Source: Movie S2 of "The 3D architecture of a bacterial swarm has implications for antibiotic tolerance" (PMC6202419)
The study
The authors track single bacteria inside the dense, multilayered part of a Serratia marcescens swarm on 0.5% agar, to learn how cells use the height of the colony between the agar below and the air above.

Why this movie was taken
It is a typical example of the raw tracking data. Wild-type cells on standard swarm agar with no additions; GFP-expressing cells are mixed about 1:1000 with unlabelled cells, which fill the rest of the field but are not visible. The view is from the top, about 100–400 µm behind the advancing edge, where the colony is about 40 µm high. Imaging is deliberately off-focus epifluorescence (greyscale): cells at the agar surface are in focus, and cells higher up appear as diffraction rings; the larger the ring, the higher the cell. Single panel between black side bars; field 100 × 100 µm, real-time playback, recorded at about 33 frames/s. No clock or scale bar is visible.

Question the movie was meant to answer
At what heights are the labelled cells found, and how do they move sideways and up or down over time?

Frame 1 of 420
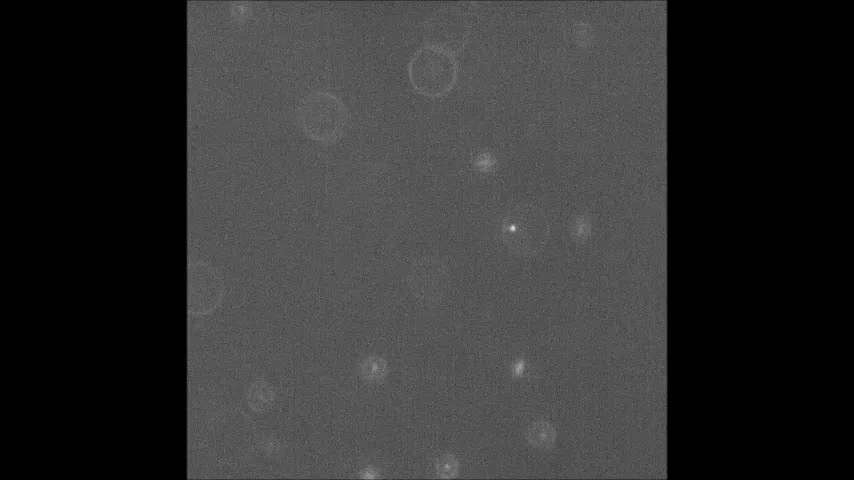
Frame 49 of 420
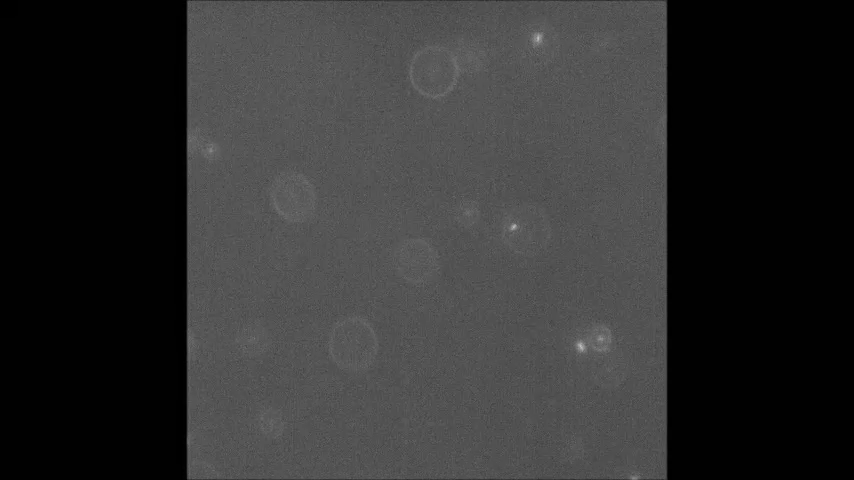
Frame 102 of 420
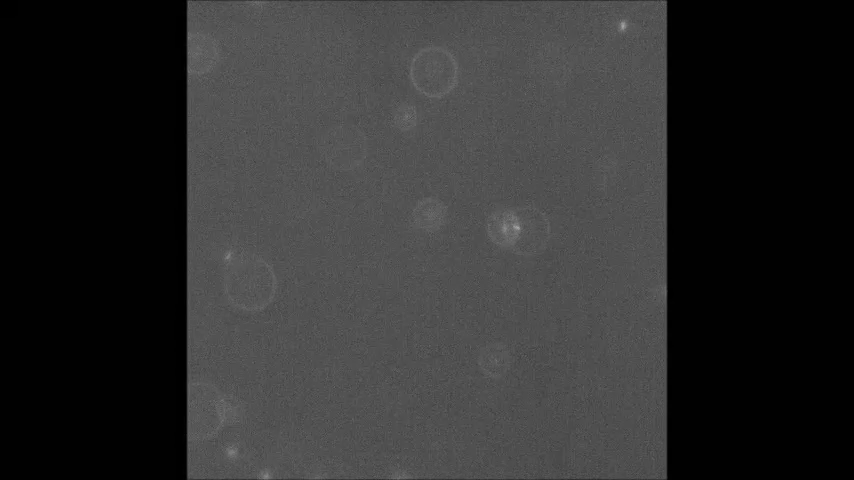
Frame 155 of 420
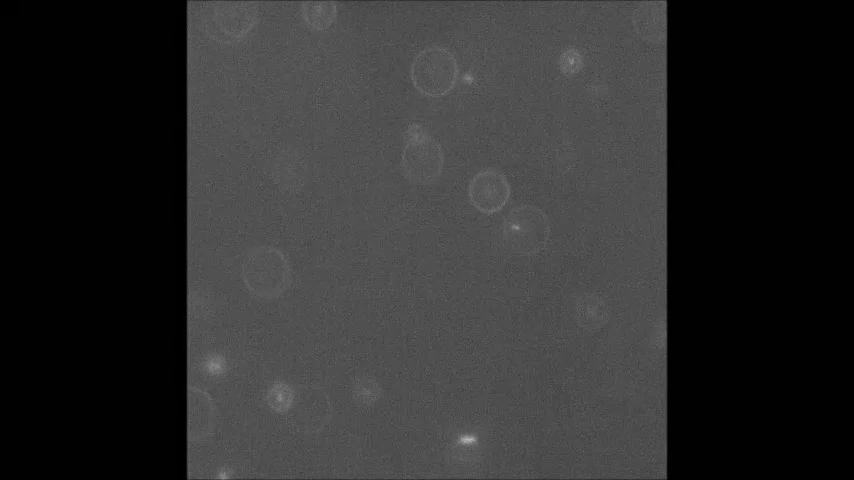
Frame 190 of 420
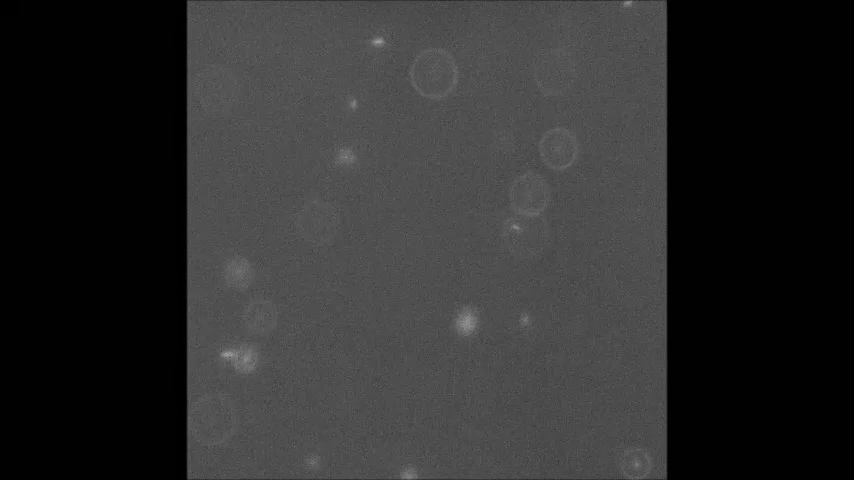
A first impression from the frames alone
Sideways speed peaks at mid-depth and falls near both boundaries, most strongly near the top. From the track summary, median sideways speed is about 18 µm/s near focus, 25 µm/s with small to medium rings and 12 µm/s or less with broad rings. Drag by the agar is expected. Slowing near a free liquid surface is less expected, because that surface should resist motion little unless surfactant or packed cells stiffen it. Inference: the top may behave as a partly rigid boundary, or cells there may point vertically and so show little sideways motion.

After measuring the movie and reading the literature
Swarm cells slow down near the top
In this movie of a thick bacterial swarm, cells move fastest low to mid-depth, perhaps a little slower near the agar and much slower near the air, which the authors had already plotted and discussed.

What could not be tested comes first. No second untreated raw movie, surfactant mutant, glass-covered movie or bead recording is available, so only the speed pattern in one movie is shown here. Its cause is inferred.

The pattern is there. After removing stuck objects, 145 tracks remained. Median sideways speed was 2.1-2.9 px/frame near focus, 3.7 at small rings, about 3.1-3.5 over middle sizes, then 1.9, 1.25 and 0.67 for the widest. Of 30 broad-ring tracks, 29 were slower than the mid-ring median. Of 19 cells seen in both zones, 17 slowed when their rings were broad; 2 did not. The bottom dip is weaker: 40 of 57 tracks lay below the mid-ring median (p=0.049), but only 22 of 37 or 30 of 50 within-track comparisons agree (p about 0.06-0.07). Removing more stuck fragments made this dip smaller.

Missed fast rings do not explain the top. Injected broad rings were recovered at the right speed, though 72% of one dim set was tracked and rings below 60% brightness were not tried.

One comparison goes against a universal rule. In the kanamycin movie, 19 broad-ring tracks kept a median of 2.84 px/frame. The authors plot the same: speed holds to level 13 and falls at 14-15. These cells can make surfactant, so this weakens a surfactant-only account, unless focus or the drug is responsible.

The reader's two explanations fare less well. Upright cells should keep vertical motion, but ring-size change slowed in 18 of 19 tracks, as in Fig. 2C. Orientation itself was not measured. A simple rigid surface sits badly with the glass test, where speed is nearly flat. The authors favour a surfactant-linked layer or hydrodynamic interaction and leave the mechanism open. I give the surfactant link about 0.55, because surfactant-mutant speeds are stated but not plotted.

The finding is already published. Fig. 2B shows xy speed peaking at level 4 and nearly zero at level 15, and the text discusses it. The nearest paper is therefore the source itself; the two tracer papers I opened measure surfaces, not cells by depth.

A caution on units: the legend says 100 µm, but Fig. 1C's bar implies about 208 µm, Movie S3 axes reach 200 and sharp cells are about 8 px long. The reader's µm/s are probably half the true values. The shape is unaffected. Verdict: a correct observation, ordinary because already reported.

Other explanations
1. Simple rigid, no-slip top (reader): for, cells slow there; against, real glass gives flat speed and the authors say the boundary behaves opposite to the standard expectation. About 0.15. A stiffened surfactant film is not excluded.
2. Vertically pitched cells (reader): predicts vertical motion kept; ring-size change falls in 18 of 19 tracks and z speed falls in Fig. 2C. Cells upright but halted are not excluded, since orientation was not measured. About 0.05 as the cause.
3. Tracking loss of faint fast rings: injected rings recovered and kanamycin broad rings tracked fast. Very dim rings untested. About 0.05.
4. A few stuck cells dominate: removed, and fall persists in 29 of 30 tracks. About 0.03.
5. Gradient in oxygen, nutrient or activity: Che- mutants keep the profile (Fig. 2E), which excludes chemotaxis but not physiology. About 0.1.
6. Fewer neighbours to drive motion: occupancy drops only from level 12, but speed falls from level 7 (Fig. 2A-B). Contributor at most, about 0.15.

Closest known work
Nearest: PMC6202419 (opened; the source) - same movie type and same pattern, with Che-, glass and antibiotic comparisons. Left as new by me: within-track counts, injection control and the field-size discrepancy; no new biology.
PMC4613199 (opened, passages): bead flow on top of B. subtilis swarms; cites a stationary upper surface in E. coli and superdiffusive tracers on Serratia/Bacillus. Surface beads, no cell speed by height.
PMC6881698 (opened, passages): nanorods about 2 µm above a B. subtilis monolayer; quotes about 9 µm/s for MgO particles. No depth profile.
PMC11481389, PMC4598630: search listing only, not opened.

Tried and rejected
First matched-filter detector gave false rings around bright spots; replaced by one with sector checks, hits merged before linking. First stuck-cell filter missed short fragments; a check corrects this, raising the focus bin from 1.65 to 2.10 px/frame and so weakening the bottom dip. An earlier detector run returned no output. Vertical speeds near focus are unreliable because ring size changes in coarse steps there. Heights are anchored to the 35 µm label of Fig. 1C and approximate. Kanamycin covers frames 1-360 only; its bins below R 14 hold 1-3 tracks and were not used; its R 14-16 bin is lower (1.86, 9 tracks).

